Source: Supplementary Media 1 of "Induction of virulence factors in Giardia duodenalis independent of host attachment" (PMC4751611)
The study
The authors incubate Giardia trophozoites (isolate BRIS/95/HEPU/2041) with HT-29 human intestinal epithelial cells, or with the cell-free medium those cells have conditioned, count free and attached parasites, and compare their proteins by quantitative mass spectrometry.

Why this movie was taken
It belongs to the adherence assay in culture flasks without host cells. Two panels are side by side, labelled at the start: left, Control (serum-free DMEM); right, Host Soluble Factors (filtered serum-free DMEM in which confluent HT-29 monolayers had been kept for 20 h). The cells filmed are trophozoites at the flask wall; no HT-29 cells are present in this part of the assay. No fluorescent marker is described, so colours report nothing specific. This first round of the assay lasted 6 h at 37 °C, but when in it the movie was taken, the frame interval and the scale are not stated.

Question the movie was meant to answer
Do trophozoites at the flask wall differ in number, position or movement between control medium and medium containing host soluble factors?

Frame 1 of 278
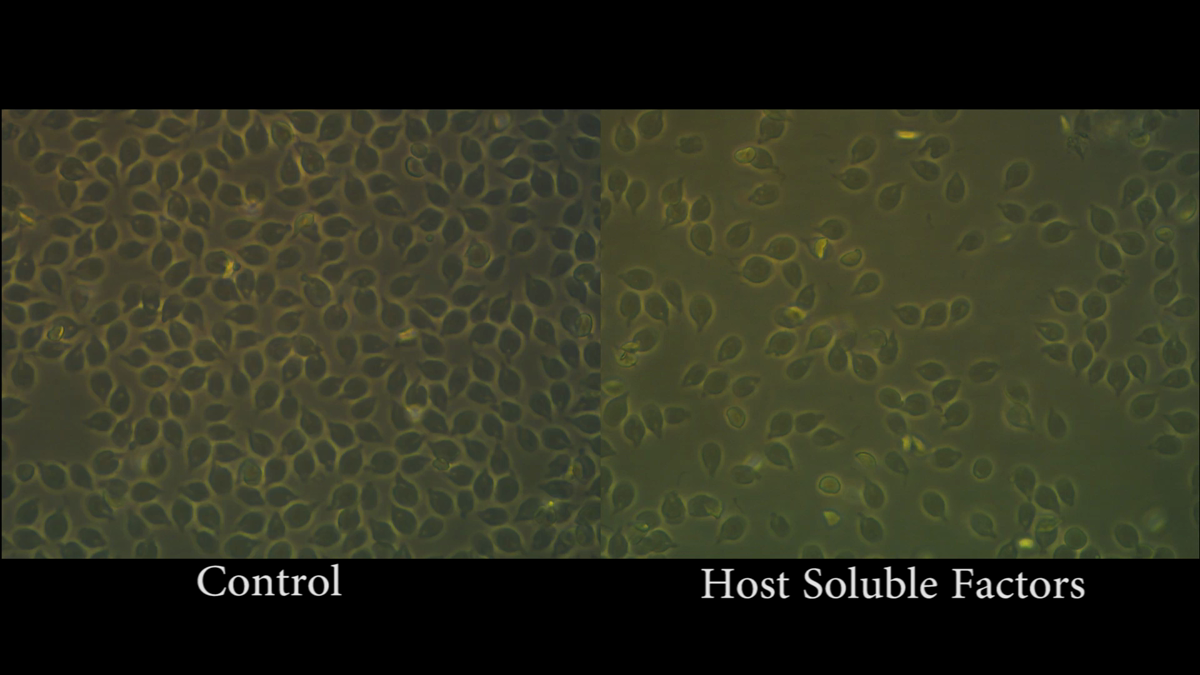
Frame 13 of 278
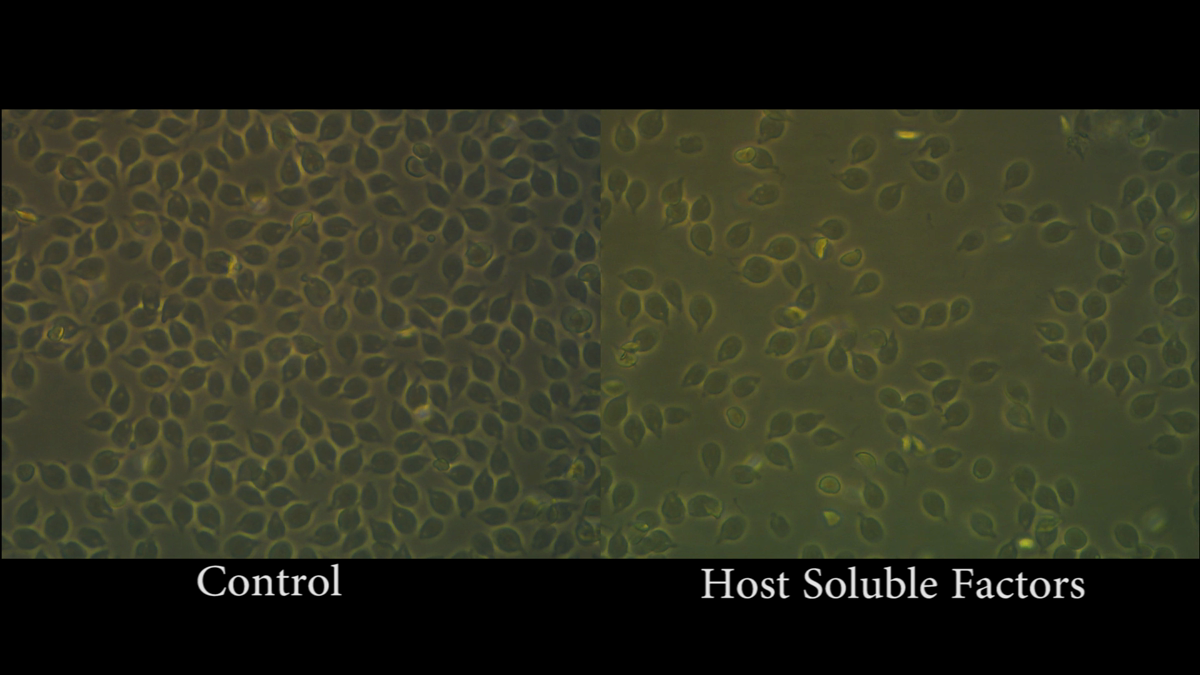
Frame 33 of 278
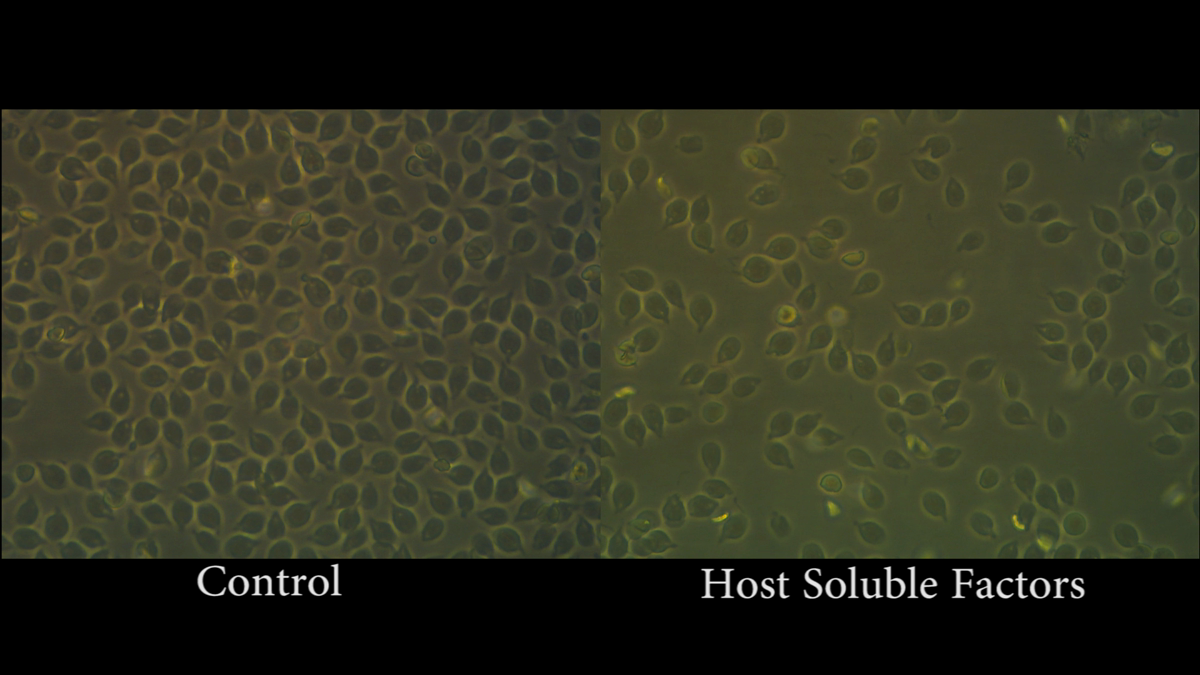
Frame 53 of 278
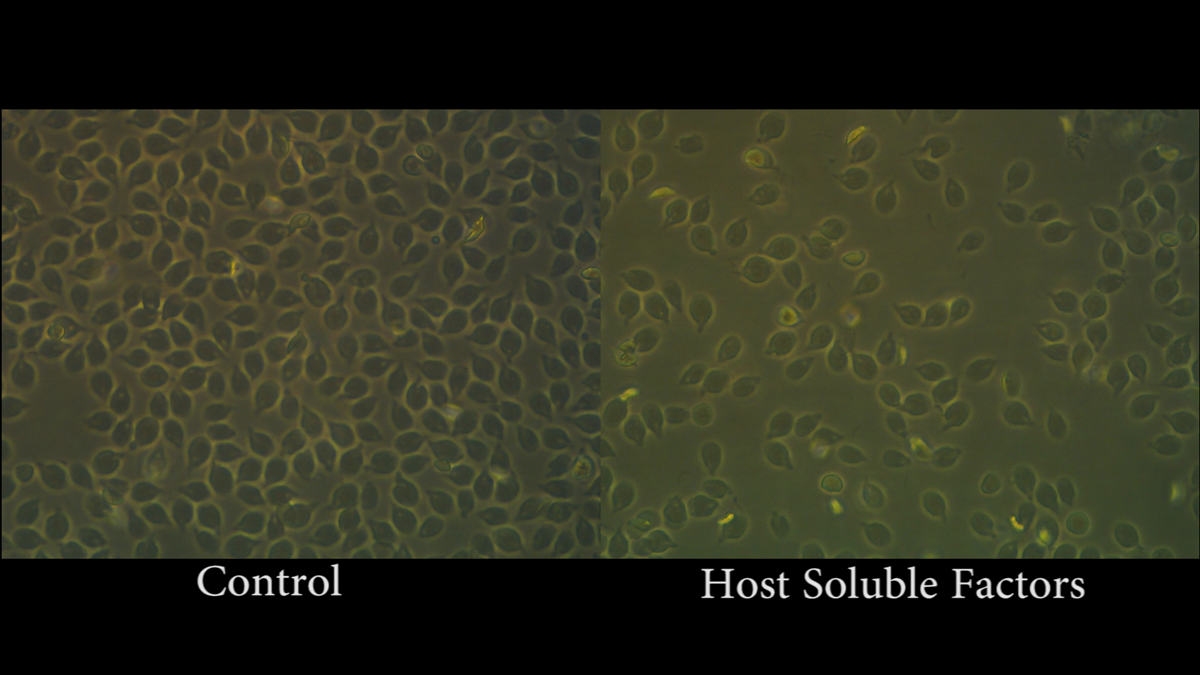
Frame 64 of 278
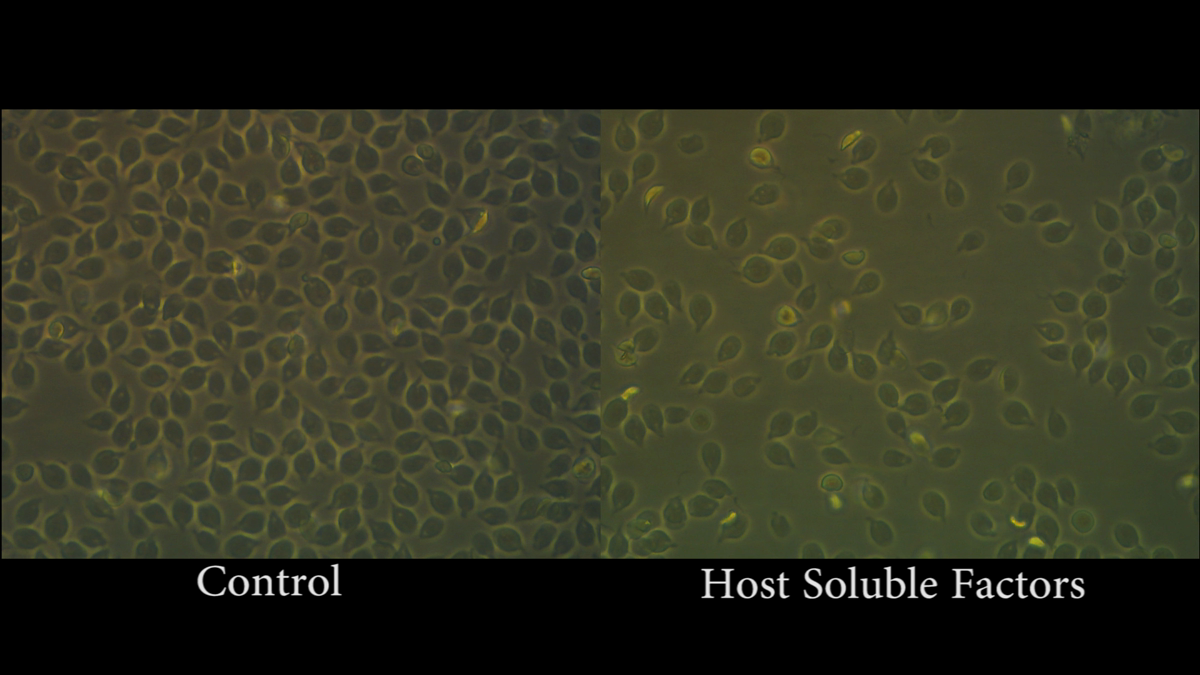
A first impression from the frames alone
Loose edge-on cells creep from one attached cell to the next in many small steps. The notes treat loose cells as rolling nearly on the spot or passing as swimmers. Followed through the contact sheets, two edge-on cells do something between these. One starts below a dome-shaped cell, moves along the flank and end of a flat teardrop (about frames 76-213), then crosses to the next flat cell and stays against it (frames 221-277). The other leaves the lower-left flat cells and ends beside the tail of another teardrop (about frames 213-277). Each covers roughly two body lengths with few backward steps and stays fairly sharp, so near the wall. This could be a slow way of searching along the wall and neighbours without a disc seal, perhaps with an edge or flagella in contact. Contact is not resolved, and identity between images rests on small steps.

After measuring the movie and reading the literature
Two loose Giardia cells drift past attached neighbours
Two unattached Giardia cells really do move slowly and steadily past attached cells, but at least one cell in plain medium does much the same and no clear preference for neighbours was found, so a search from cell to cell is not shown.

Giardia swims with flagella and clings with a ventral disc. Flat dark teardrops are attached cells; bright slivers are loose cells seen on edge. The first reader saw two slivers pass from one attached cell to the next and proposed a slow search along the wall.

What would decide this cannot be tested here: contact, height, flagellar beat, real speed, and bead drift. Each panel contains only 26 different images at an unstated interval.

The movement itself is real in 2 of 2 cells. Cell 1 travels 77 px net over 117 px with 3 of 25 steps backward; cell 2 travels 62 over 80 px with 1 of 15 backward. Their identity-secure parts alone beat random walks, 58 of 79 px and 47 of 49 px. The field shifts by only about 1.4 px. Two details fail. Cell 1 ends as a defocused blob. Cell 2 meets a fast cell at img14-15, where a label swap is disfavoured but possible.

The search idea gains no support. Displaced loose tracks lie within 10 px of a flat cell 52.6% of the time (n = 18, interval 35-70%), against 53.9% for random points. Cells 1 and 2 do so in 38% and 12% of images. The interval is wide, and pooling all 162 tracks gives a small excess, 63%, in a set that includes halos of attached cells. At least one control cell makes a similar journey over attached cells, so host factors are not required. Both cells overlap attached bodies in projection.

A weak shared drift may contribute: after removing halos by eye, 11 of 14 distinct right-panel cells go right (p 0.057), but only 9 of 12 tracks without cells 1 and 2 (p 0.15). It is not the whole cause, because the two cells move in opposite vertical directions in the same images.

My explanation (about 65%) is loose, weakly active cells near and above the attached layer, passing neighbours because the field is crowded. The cause is inferred, and the claim covers these two cells only.

The paper calls attached cells semi-motile in host medium and stationary in control. Fig. 3B shows edge-on cells without remark; Figs 1, 2, 5 and Supplementary Figs S4-S5 add no tracks. Skimming before disc sealing and scouting by circling with intermittent attachment are published. This is a minor case of known near-surface behaviour. Fast time-stamped imaging with beads at the same height would separate drift from motility.

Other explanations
1. Search of the wall and neighbours by edge or flagellar contact (reader): about 0.1. For: persistence in 2 of 2 cells, cell 1 following one flank. Against: no excess nearness in displaced tracks, control example, overlap with attached bodies, loss of focus. Contact unresolved.
2. Purely passive convection or sliding: about 0.15. For: suggestive rightward bias, 11 of 14 cells. Against: opposite vertical motion of the two cells and 3 of 14 cells going left.
3. Local flow from neighbours' flagella or flagellar snagging as the main cause: about 0.1. For: cell 1 at a flank. Against: no excess nearness, though the interval is wide. Untestable at this interval.
4. Identity swap for cell 2 at img14-15: possible, disfavoured (36 against 57 px); the img17-25 movement stands without it.
5. Stage drift or splicing: excluded as the cause, 1.4 px against 62-77 px.

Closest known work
Nearest: PMC3150270 (House 2011), opened by search terms: by TIRF, trophozoites skim with the ventrolateral flange and disc periphery touching before the disc seals. Same: near-wall movement without a full disc seal. Differs: disc facing the surface, stages under one to several seconds, no edge-on cells passing neighbours.
PMC8805028 (van Rijn, Eriksson 2022), opened by search terms: circling and intermittent attachment on epithelium to scout for adhesion sites, about 30-40 um/s. Same: surface exploration with stops. Differs: fast planar swimming on host cells.
PMC4751611 (source), opened: semi-motile attached cells.
Left as new: only the description of 2 edge-on loose cells passing attached siblings. Searches for contact or clustering gave no closer title or abstract; those hits were not opened.

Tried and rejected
Corrected from my first report: I had the field-drift sign wrong (attached cells shift right and up, not left), and I had used a left-panel drift count that contains many halos; that count is withdrawn. A check printed nothing and was replaced by a check. The first flat-cell mask was discarded; that of a check missed bodies and was filled over time, and still includes some background. Fixed-threshold tracking of cell 2 jumped to the fast neighbour, hence hand seeds. Automatic linking of the control cell stuck on a static spot, hence hand guidance. Bright-object tracks include halos of attached cells, so motile fractions were not compared between media.

